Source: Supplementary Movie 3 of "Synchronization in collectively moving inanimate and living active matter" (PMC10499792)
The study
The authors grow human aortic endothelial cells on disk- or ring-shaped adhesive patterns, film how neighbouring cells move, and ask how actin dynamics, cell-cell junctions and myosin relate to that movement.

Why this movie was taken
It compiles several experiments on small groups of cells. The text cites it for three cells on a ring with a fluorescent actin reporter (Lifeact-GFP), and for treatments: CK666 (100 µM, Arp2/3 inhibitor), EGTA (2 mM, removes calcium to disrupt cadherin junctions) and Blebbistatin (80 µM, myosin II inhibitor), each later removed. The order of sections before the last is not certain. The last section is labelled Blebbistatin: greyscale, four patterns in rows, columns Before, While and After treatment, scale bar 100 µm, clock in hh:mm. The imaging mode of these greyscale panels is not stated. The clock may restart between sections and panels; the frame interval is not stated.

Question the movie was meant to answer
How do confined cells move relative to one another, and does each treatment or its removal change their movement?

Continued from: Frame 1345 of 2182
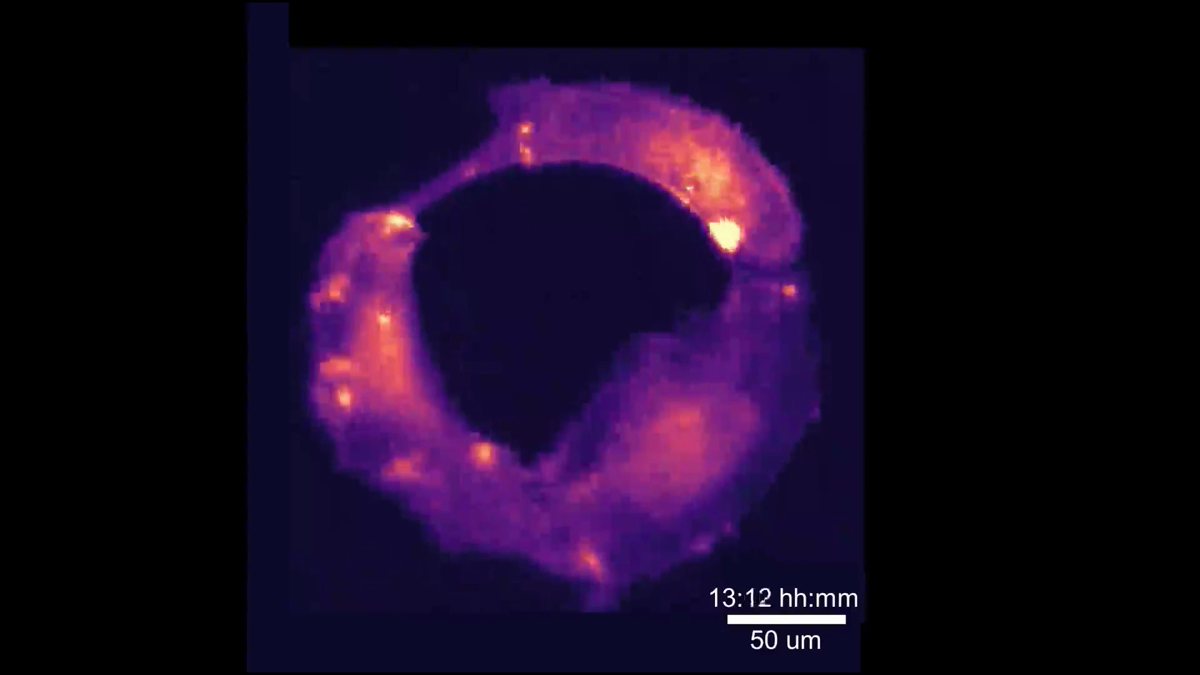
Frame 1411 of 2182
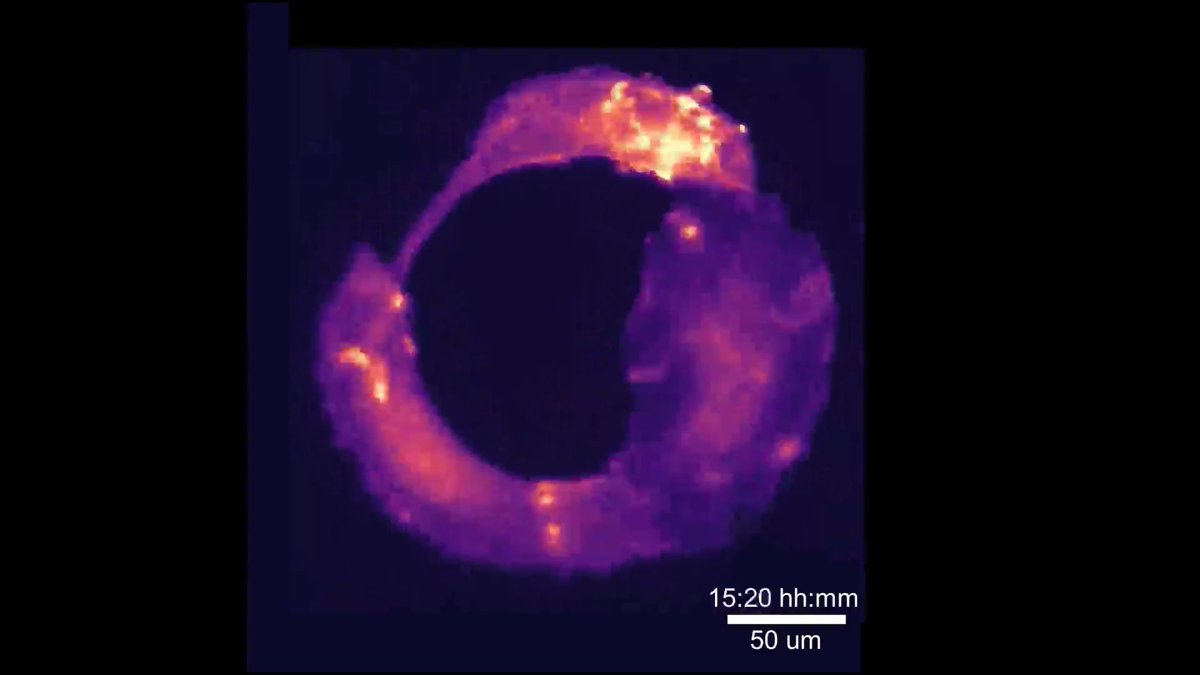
The three cells keep circulating counterclockwise, but the top cell now lags: its rear recedes only about 30 µm in 128 minutes, roughly half the pace seen earlier in this ring. Its single rear actin focus breaks into several, which by 15:20 form a dense, knobbly network over a compacted rear half. This fits strong contraction, probably with blebs or ruffles, that pays out little displacement, as if that end were still anchored.

At its front, the lamella's free outer tip extends as a spur at 13:36 and is gone by 14:00, leaving the front to taper into the strand held by the left cell. Contact may thus favour the attached side. The left cell's rear retracts mostly by 14:16, with a bright actin focus at the attachment, then stalls and pushes a small tip backward from 15:04, a local counter-protrusion.

The dim cell hugs the track at 14:16, then broadens inward again while its front closes in behind the top cell.

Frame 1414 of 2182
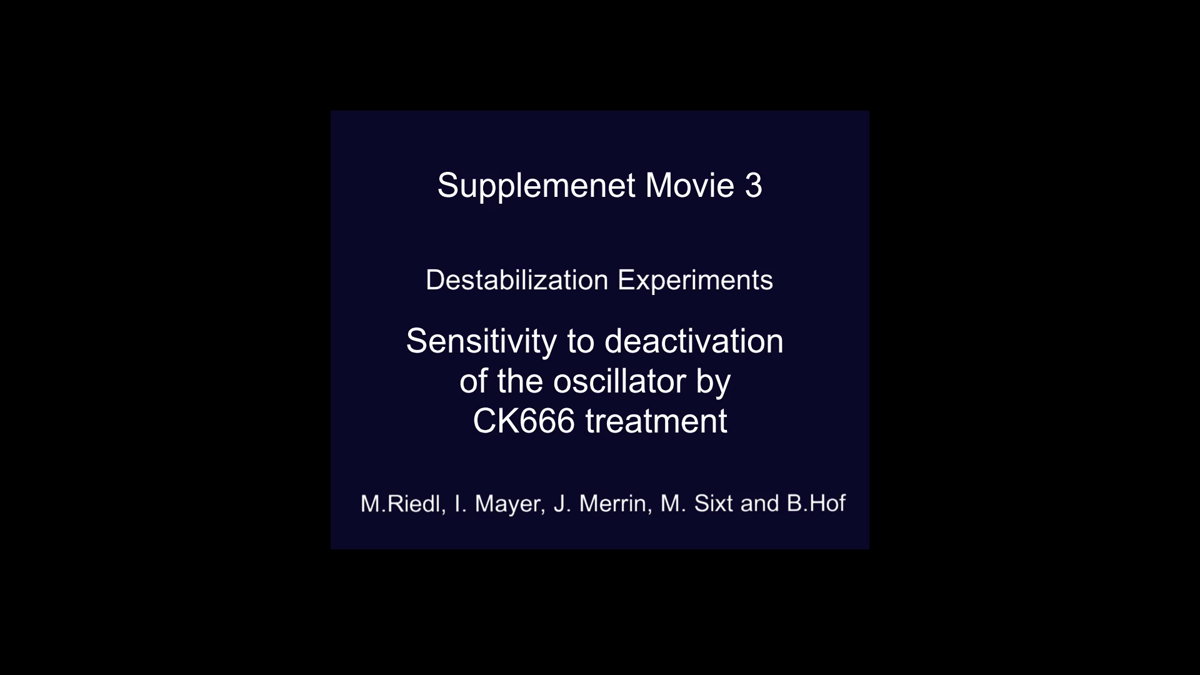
The three-cell ring section ends at 15:20 with no cell having completed a lap and the top cell's stall unresolved. Its cells shared a direction for about 11 hours and covered more than half the ring. No cell is in view now: a title card announces CK666 and calls its target "the oscillator", the authors' label, which probably refers to recurring actin activity like the arcs and ruffles seen in the ring.

CK666 holds Arp2/3 inactive, so new branched actin should fail while formin-built bundles, myosin II and cadherin contacts may persist. If branched actin drives the movement, cells should lose broad lamellae and slow or stop while staying joined, then resume after washout, perhaps in a new direction. If contraction alone suffices, they should keep circulating. Because lamellipodia and actin waves both need Arp2/3, a stop would not by itself show that the oscillation, rather than protrusion in general, is what matters.

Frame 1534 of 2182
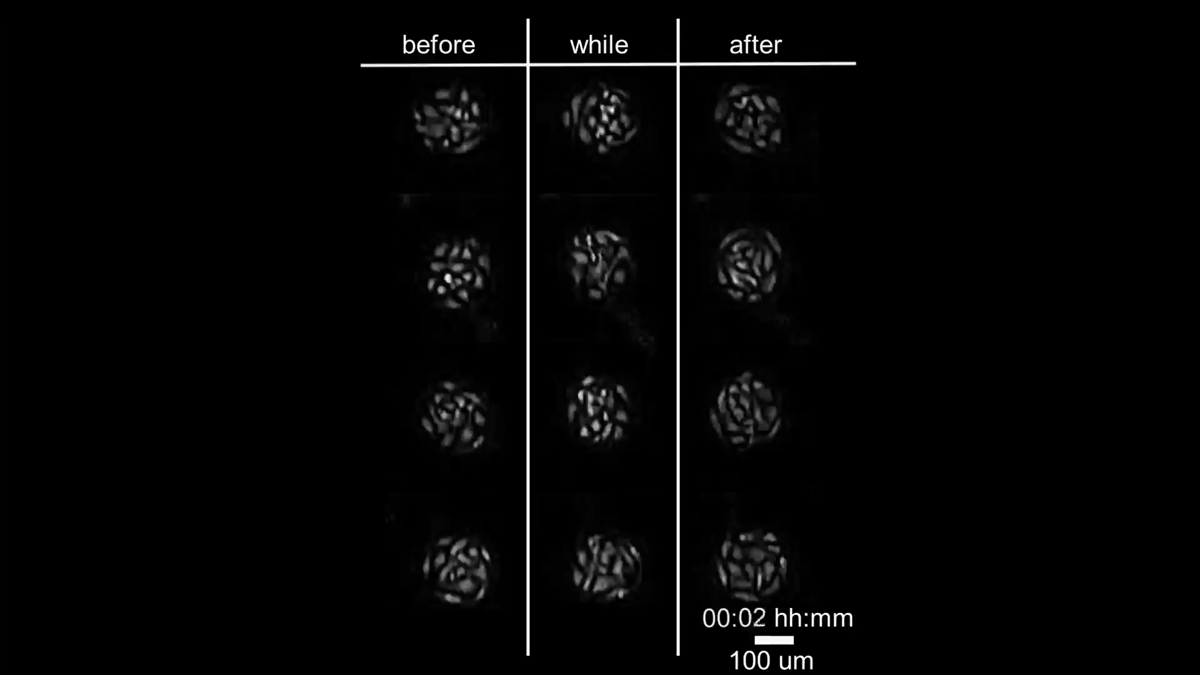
The endothelial cells are now in larger groups, with roughly 20 to 30 bodies packed on each disk about 180 µm across, so most cells have neighbours on several sides instead of one at each end. The before, while and after CK666 panels play side by side, probably showing the same four groups in successive periods. At 00:02 this is only a starting state, and neither movement nor its loss can be judged.

The cells remain spread over every disk in the while panels, so Arp2/3 inhibition has not caused wholesale detachment. The second group looks more irregular under CK666, with uneven bodies and dark spaces, whereas its after panel shows slender outer cells lying along the edge. Edge alignment occurs in other panels too, including under the drug, so it probably reflects confinement and does not prove circulation.

The contrast is unstated and lamellae are not resolved, so my predicted loss of broad lamellae may be untestable here; displacement of cell bodies must provide the answer.

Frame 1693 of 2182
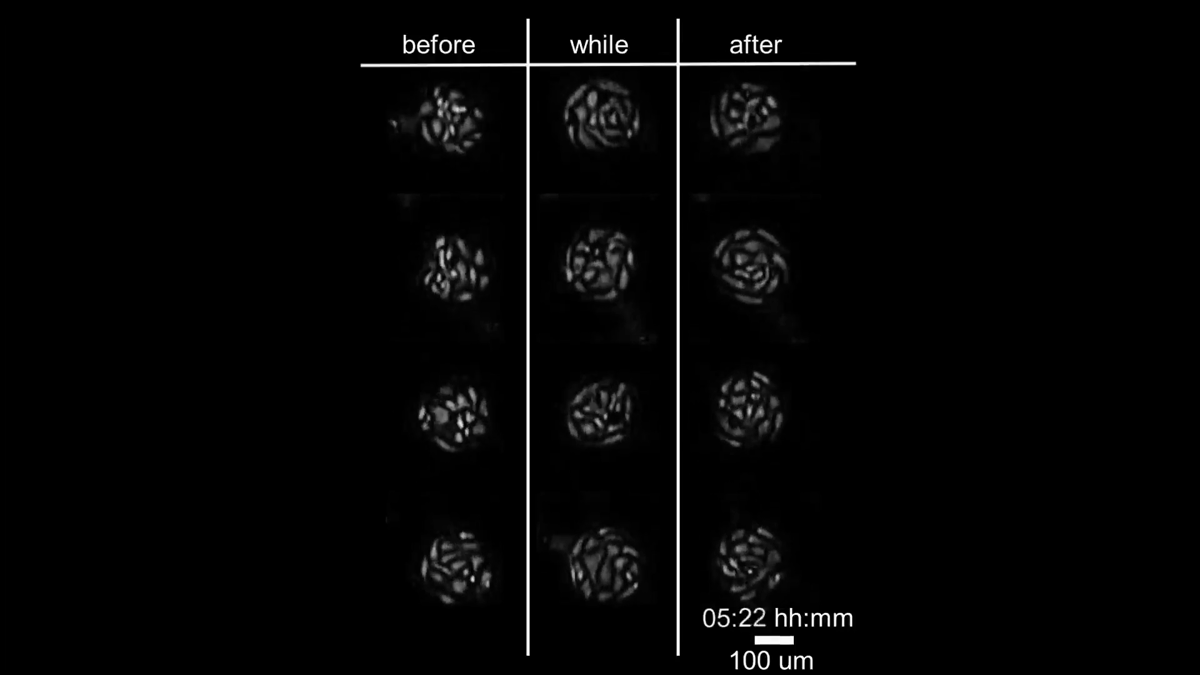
CK666 slows the cells and largely breaks up their shared rotation. Before treatment all four groups circulate clockwise as viewed: cells move at about 50–65 µm per hour, and 35–50 µm per hour of that is common drift around the disk. Under the drug, cell speed falls to about 30–40 µm per hour and the common drift to 15 µm per hour or less, with the first group creeping the other way. Cells therefore still shift and change shape but no longer agree well on a direction. Blocking Arp2/3 probably weakens the lamellipodia that push cells forward and between neighbours, while myosin II, formin-built actin or incomplete inhibition sustains the rest. In MCF10A epithelial cells too, Arp2/3 inhibition impairs directed migration [PMC4072770].

The third treated group drifts clockwise at about 30 µm per hour in the first hour, then loses this, so coordination can run down under the drug.

After washout all four groups rotate clockwise again at 15–30 µm per hour. The second starts almost without rotation and gains it over hours, as expected of recovery. Slender cells along the edge appear with and without rotation, so edge alignment is not its sign.

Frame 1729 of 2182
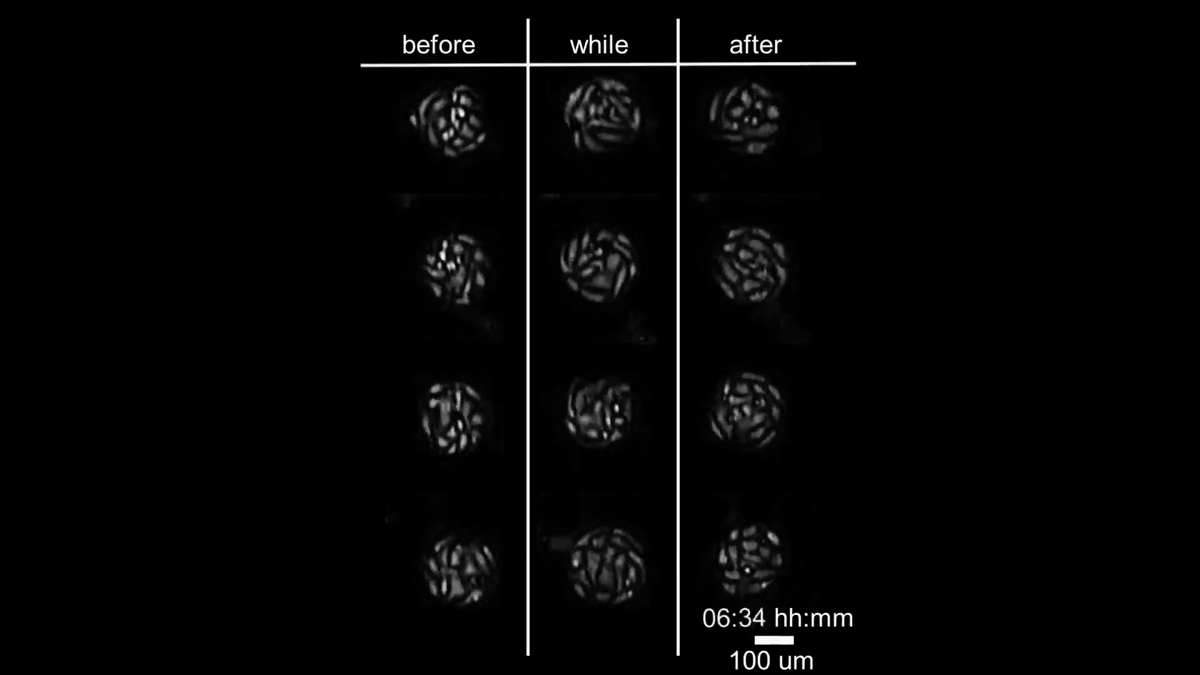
CK666 keeps the treated groups the slowest, and all four are affected rather than one. Their cells now move at only about 20–26 µm per hour with 13 µm per hour or less of common drift, two groups creeping clockwise and two the other way. The fourth group shows it best: its long central bodies and the slender cells around them hold nearly the same arrangement for 72 minutes. The first still reshapes locally, its concentric inner bodies giving way to long cells stacked across the disk. Less branched actin probably means weaker protrusion, so cells change shape without making headway, although crowding or flattening could also lock them in place.

Three groups before treatment still rotate clockwise, at about 24–41 µm per hour. The first has slowed to about 11, close to the treated groups, so untreated rotation also wanes and speed alone does not identify the drug.

After washout all four groups rotate clockwise at about 15–24 µm per hour. Recovery is thus real but partial in speed, and either residual drug or the age of the culture could explain the shortfall.

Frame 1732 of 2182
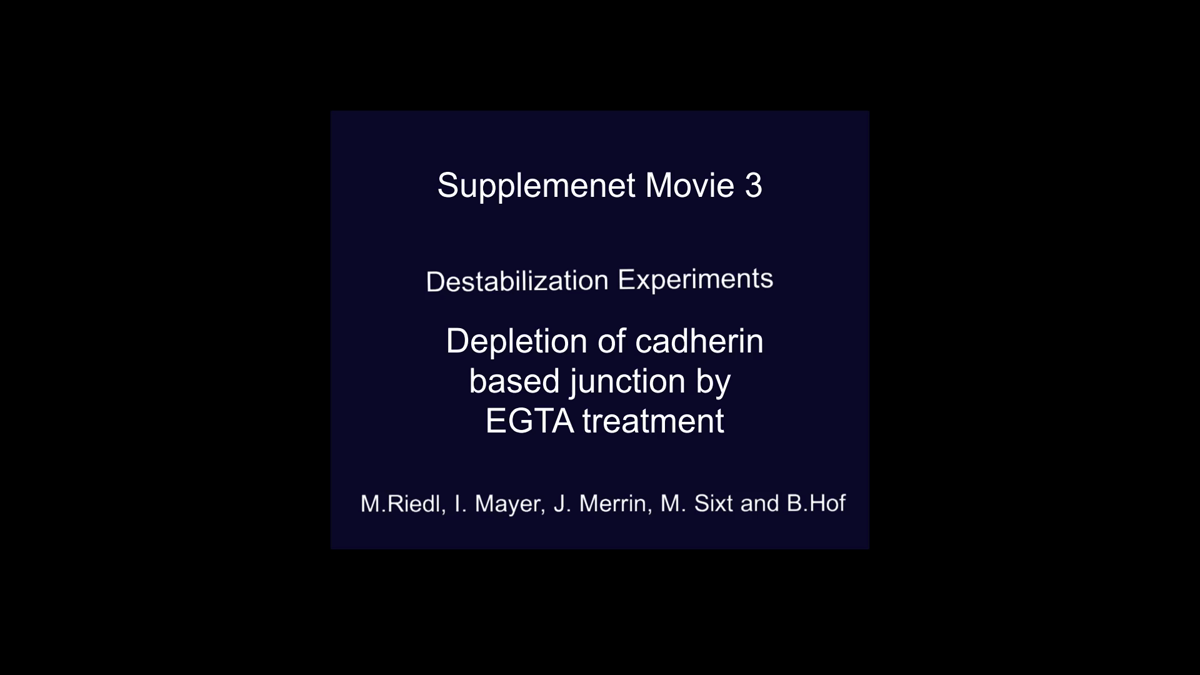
The CK666 section ends at 06:34 with Arp2/3 supported as a motor of the shared rotation: all four groups circulated before treatment, lost most of that drift under the drug and regained it after washout. It does not separate the actin oscillation from protrusion in general, because both need Arp2/3 and both would fail together. No cell is in view now; a title card announces cadherin junction depletion by EGTA.

EGTA binds the extracellular calcium that keeps VE-cadherin rigid and able to pair between neighbours, so contacts should loosen within minutes while Arp2/3 and myosin II keep working. If junctions coordinate the cells, they should go on moving but lose their common direction, then realign once calcium returns and contacts re-form. This would also test my guess that cadherin holds the stretched strands in the ring. If confinement and collision suffice, shared movement should persist. Integrins need divalent cations too, so rounding, detachment or a general stop would point beyond junctions.

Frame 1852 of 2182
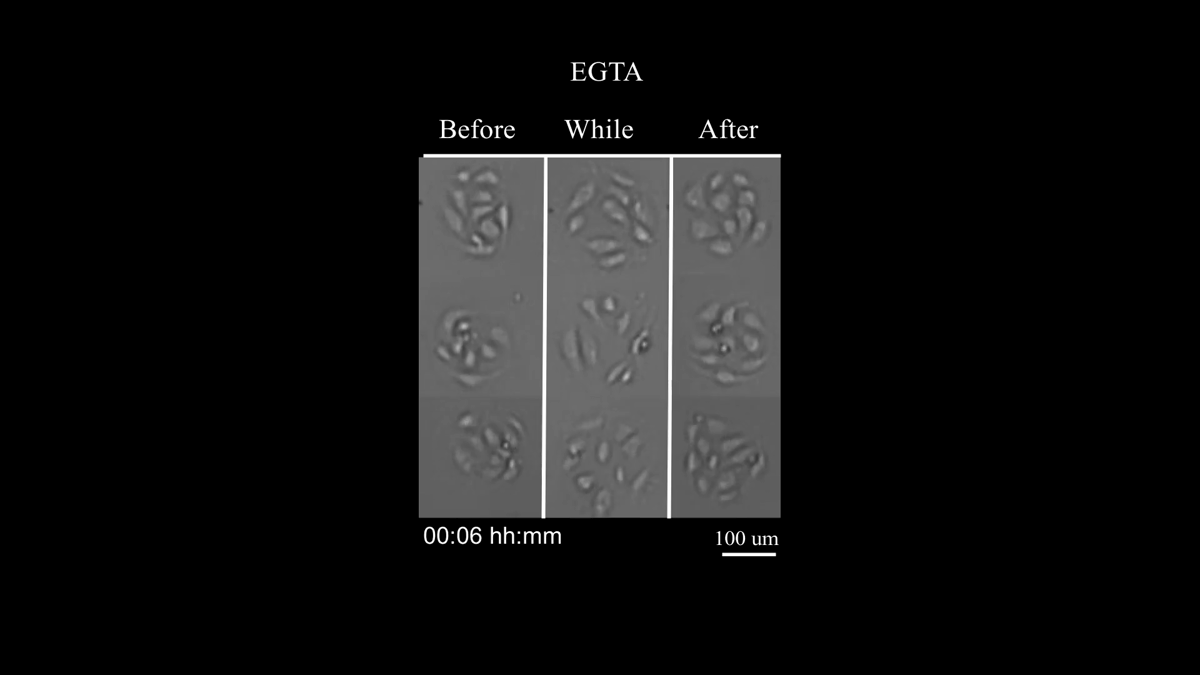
The endothelial cells look less tightly joined under EGTA: in all three groups the bodies stand apart with bare-looking gaps, most clearly in the second, where single cells and pairs surround an open centre. Before treatment they cluster more closely, over roughly 120–150 µm against 150–175 µm in the drug. This fits loss of VE-cadherin pairing, which would free cells from neighbours' inward pull and let them spread toward the pattern edge, although thin, flat margins may still touch unseen.

Most treated cells remain elongated and attached, so integrin adhesion has not broadly failed, and any later change in movement is less likely to reflect simple detachment. In the after panels the cells sit closer together again, with outer cells curving along the edge in the second group, consistent with contacts re-forming once calcium returns.

At 00:06 this is a comparison of starting arrangements; whether the cells share a direction before, during or after EGTA must come from their displacement.

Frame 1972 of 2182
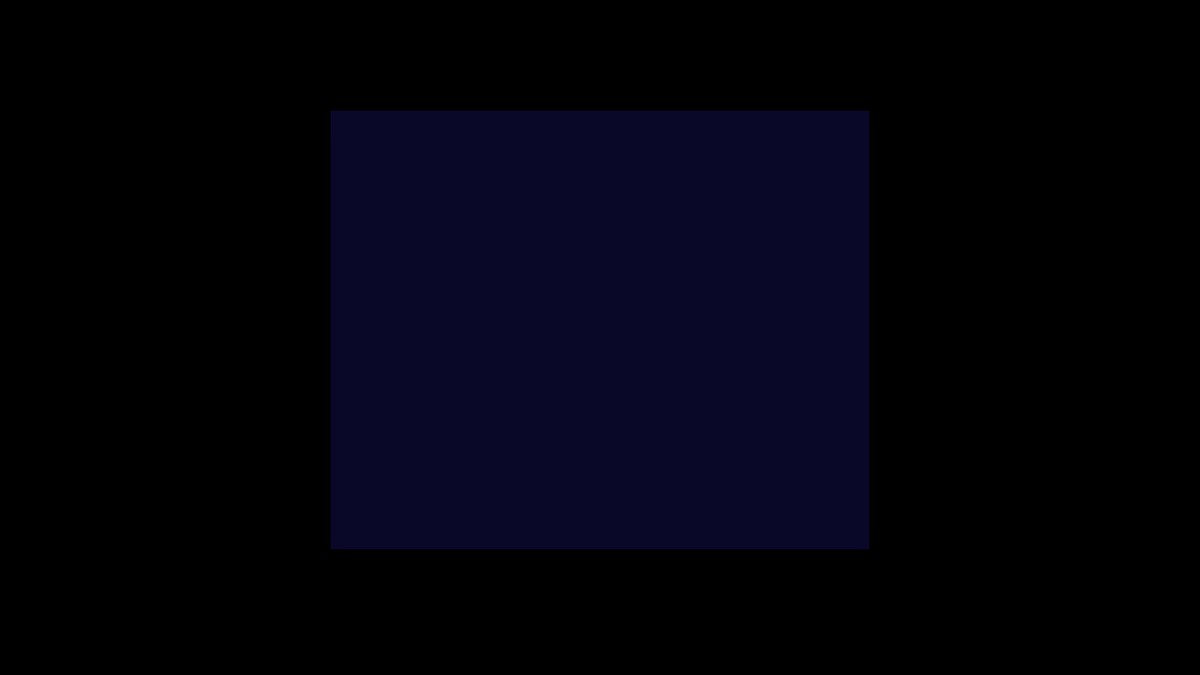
EGTA leaves the endothelial cells motile but loosens their agreement on direction, unequally between groups. Before treatment all three groups circulate clockwise as viewed, with common drift of about 23–30 µm per hour. Under EGTA the first group keeps moving at about 30 µm per hour with almost no net rotation, its cells opening around the centre by 01:13 and crowding into the upper half by 05:40. The second keeps only a weak clockwise drift, about 13 µm per hour, as long cells cut across its centre. The third still rotates at about 30 µm per hour although its cells stand apart.

Low calcium has therefore not stopped protrusion, contraction or adhesion, and strong cadherin pairing appears to help align cells without being strictly required. In the third group, collision and the boundary may suffice, or residual contacts may remain.

After calcium returns, all three groups rotate clockwise at about 17–24 µm per hour, consistent with contacts re-forming. Edge-hugging cells also appear under EGTA, so they cannot serve as a sign of rejoined contacts, as I used them earlier. The section has now given way to an empty panel.

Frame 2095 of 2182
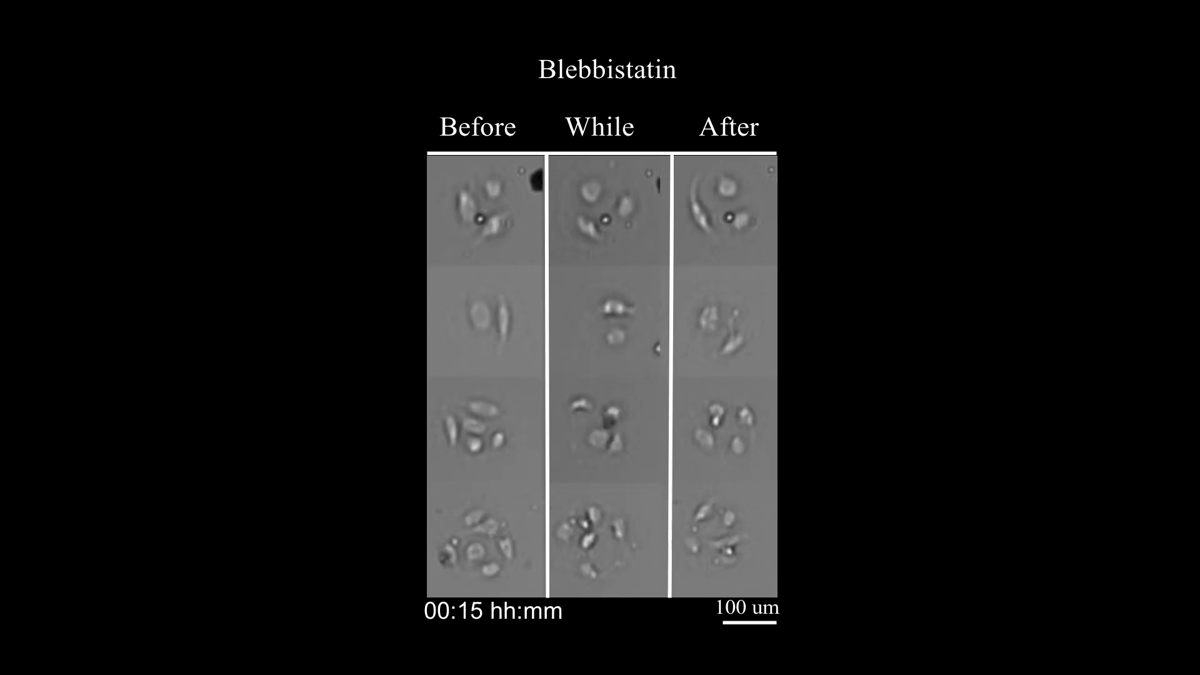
The cells are now in much smaller groups, from two to about seven per pattern, and the treatment targets contraction. Blebbistatin holds myosin II in a weakly actin-binding state, so rear retraction and tension across junctions should fall while Arp2/3 protrusion continues. If contraction turns protrusion into travel, cells should stretch without clearing their rears and lose shared direction. If protrusion suffices, they should keep circulating.

At 00:15 only shape can be compared. Before treatment most bodies are smooth ovals or spindles. Under the drug several are lobed or bent, and in the fourth group a fine process curves along the edge from the lowest cell. This fits a tail that myosin has failed to retract, although a cell in the second group's after panel also trails a beaded strand, so such tails are not specific to treatment unless recovery is incomplete. A slender, edge-hugging cell in the first after panel may reflect regained tension or simply the boundary. Cells stay attached, but movement cannot be judged yet.

